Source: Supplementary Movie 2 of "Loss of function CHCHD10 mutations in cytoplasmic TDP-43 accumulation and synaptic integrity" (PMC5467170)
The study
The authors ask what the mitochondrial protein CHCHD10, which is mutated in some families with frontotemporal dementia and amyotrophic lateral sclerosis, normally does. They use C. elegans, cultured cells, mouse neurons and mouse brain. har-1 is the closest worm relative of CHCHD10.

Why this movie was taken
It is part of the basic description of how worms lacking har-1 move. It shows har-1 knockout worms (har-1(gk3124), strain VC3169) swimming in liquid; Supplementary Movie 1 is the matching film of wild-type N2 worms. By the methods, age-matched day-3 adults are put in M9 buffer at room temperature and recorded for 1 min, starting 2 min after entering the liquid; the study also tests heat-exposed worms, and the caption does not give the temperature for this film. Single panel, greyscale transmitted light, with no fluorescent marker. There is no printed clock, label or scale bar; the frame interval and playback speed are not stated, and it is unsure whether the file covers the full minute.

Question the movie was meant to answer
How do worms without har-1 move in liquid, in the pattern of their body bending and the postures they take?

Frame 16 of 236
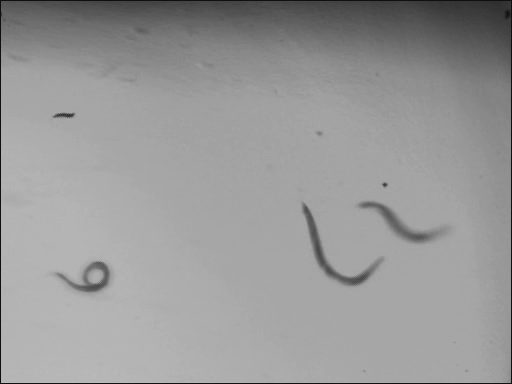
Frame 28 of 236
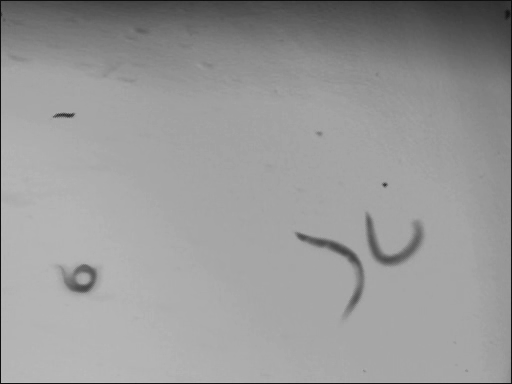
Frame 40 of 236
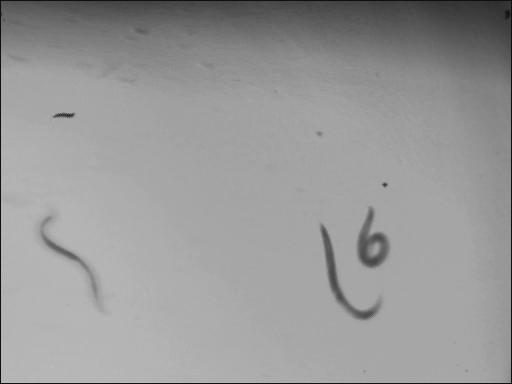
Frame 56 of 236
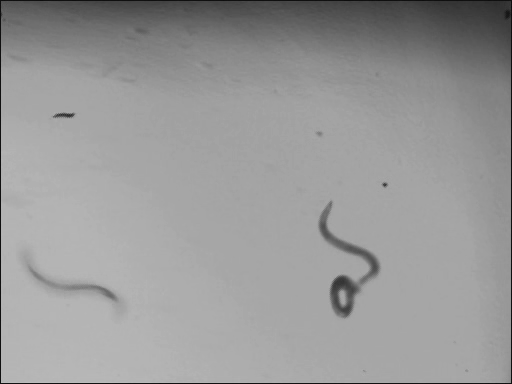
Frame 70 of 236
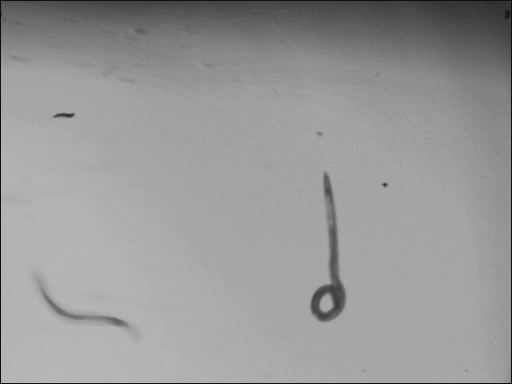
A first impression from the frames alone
All six coils wind in the same rotational sense. Traced from the stub outside the ring inward, every coil winds counterclockwise in the image: frames 14-28 (isolated), 34-48 (right-hand), the hook left at 74 (middle), 130-135 (thin-tipped), 130-148 (isolated again) and 189-195 (middle again). The notes never compared handedness. If coiling were a random failure to switch sides, both directions should appear. The thin-tipped worm's deep C at 101 turns the same way when read from the thin tip. Inference: loss of har-1 may expose a bias of the motor circuit toward one body side. It is established that omega turns are mainly ventral, so exaggerated ventral turning is one candidate. If the thin-tipped worm's second coil really is a tail coil, it bends toward the opposite body side, leaving five of six alike. There are only three animals, so chance, or all worms lying on the same side, remains quite possible.

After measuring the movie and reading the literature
Six coils, one direction, no proven side bias
Three mutant worms curled up six times in the same direction on screen, but two of them also bent deeply the other way and belly and back cannot be told apart, so the film does not show a one-sided nerve or muscle fault.

The question was whether har-1 mutant worms coil preferentially to one side. Tests that would decide it, the position of the vulva, rolling, wild-type coils and more animals, cannot be run on this film.

It holds six coils, two in each of three worms. Traced as they close, from the end left outside to the end curling in, 6 of 6 run counterclockwise on screen, through about 290 to 380 degrees. That part of the observation stands.

The tracing rule is fragile. In several coils the inner tip slides round and emerges, so the stub is a different end later in the same coil. The frame-74 hook is clockwise if read literally from the straight end. More damaging, the thin-tipped worm's deep C at frame 101 does not match its coil: from blunt to thin end the coil is +323 degrees, the C is -205 and a U at 116 is -211 (the U confirmed by automatic tracking). The isolated worm also hooks clockwise at frame 110 (by eye). So two of three worms bend deeply both ways.

Some measurements favour a preference. In the isolated and middle worms the largest tracked bends lie on the coil side, including one 247-degree bend that did not close into a coil, and the isolated worm's strokes are offset. Strokes in the other two are near symmetric.

Screen direction is also the wrong variable. Worms bend dorsally and ventrally, and an animal may lie on either side, so a ventral bias predicts mixed directions between animals. CeleST's authors say that swimmers randomly favour left or right relative to the camera. Only repeats within an animal inform: three of three match at best, a one-in-eight chance result.

Head and tail are clear in the isolated and middle worms if they swam forward. The right-hand worm's waves reversed mid-film, so whether its coils are head or tail coils is open.

The N2 film has no coils. The source paper plots time spent curling but not direction in Fig. 1, Fig. 2 and Supplementary Figs 1-2. A side imbalance is plausible: har-1 mutants lose GABAergic motor neurons, mainly in the dorsal cord, and ablating one GABAergic class biases turning, though animals lacking GABA altogether show none.

Conclusion: a true count, over-read. A har-1 body-side bias is not supported; small numbers and viewing geometry suffice. A within-animal preference in these three worms remains possible, at about one in eight. The cause is untested.

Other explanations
(a) Each worm prefers its own body side for full coils: about 13%. For: 3/3 repeats match if ends are followed; isolated worm's 247 deg CCW bend at f42-45 and stroke offset; ventral deep turns are established (PMC3614513); har-1 mutants lose GABAergic neurons, mainly in the dorsal cord. Against: opposite deep bends in two worms, near-symmetric strokes in two, three animals, no vulva, possible rolling. (b) Same image sense in every worm whatever side it lies on (left-right chirality): about 2%; only the 6/6 count supports it. (c) Head or tail coil in the thin-tipped worm: changes the head-to-tail tally, not the A-to-B count. If thin = tail (needle shape, waves running towards it f80-129), coil 5 (f131) is a tail coil opposite to the other worms' coils head-to-tail; if the end emerging at f51-54 is B, its first coil is too and it swam backwards in f5-67. If thin = head, all six agree and it swam backwards in f78-129. Unresolved. (d) Display flip, splicing or drift: cannot change relative handedness within one film; none found.

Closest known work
Nearest, opened at passages: PMC4102393 CeleST. Same: 'O' and '6' curls, signed bending asymmetry, reverse swimming; it takes absolute asymmetry because left/right to the camera is random; asymmetry and curling rise with age. Differs: not har-1, and no coil direction in the passages read. PMC5467170 (source, opened): same coils, direction not scored. PMC3614513 (opened at passages): tight ventral omega turns; ablating VD or DD GABA neurons biases turning ventrally or dorsally, GABA-deficient unc-25 animals show no bias; crawling, with side identified. PMC12123440 (opened at passages): har-1(gk3124) GABAergic neuron loss, mainly dorsal cord; no coil direction in passages read. PMC12593005 (abstract only): some swimmers intersperse left-right bends. PMC12123439 (abstract only): suppression of har-1 phenotypes. Left as new: only an unproved within-animal coil-side preference.

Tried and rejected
Row-to-row lag to find the thin-tipped worm's head: whole-body swinging dominates and the lag peaks at zero; bulge position used instead, noisy where worms overlap. Tip width as head marker: differences small and focus-dependent. N2 coils as control: none. Vulva: not resolvable. Automatic centrelines fail on closed rings, so coil angles are hand-placed; trust sign and rough size only. Automatic deep-bend count: covers only tracked frames and misses f101, f110 and closed coils, so it is not a full census.

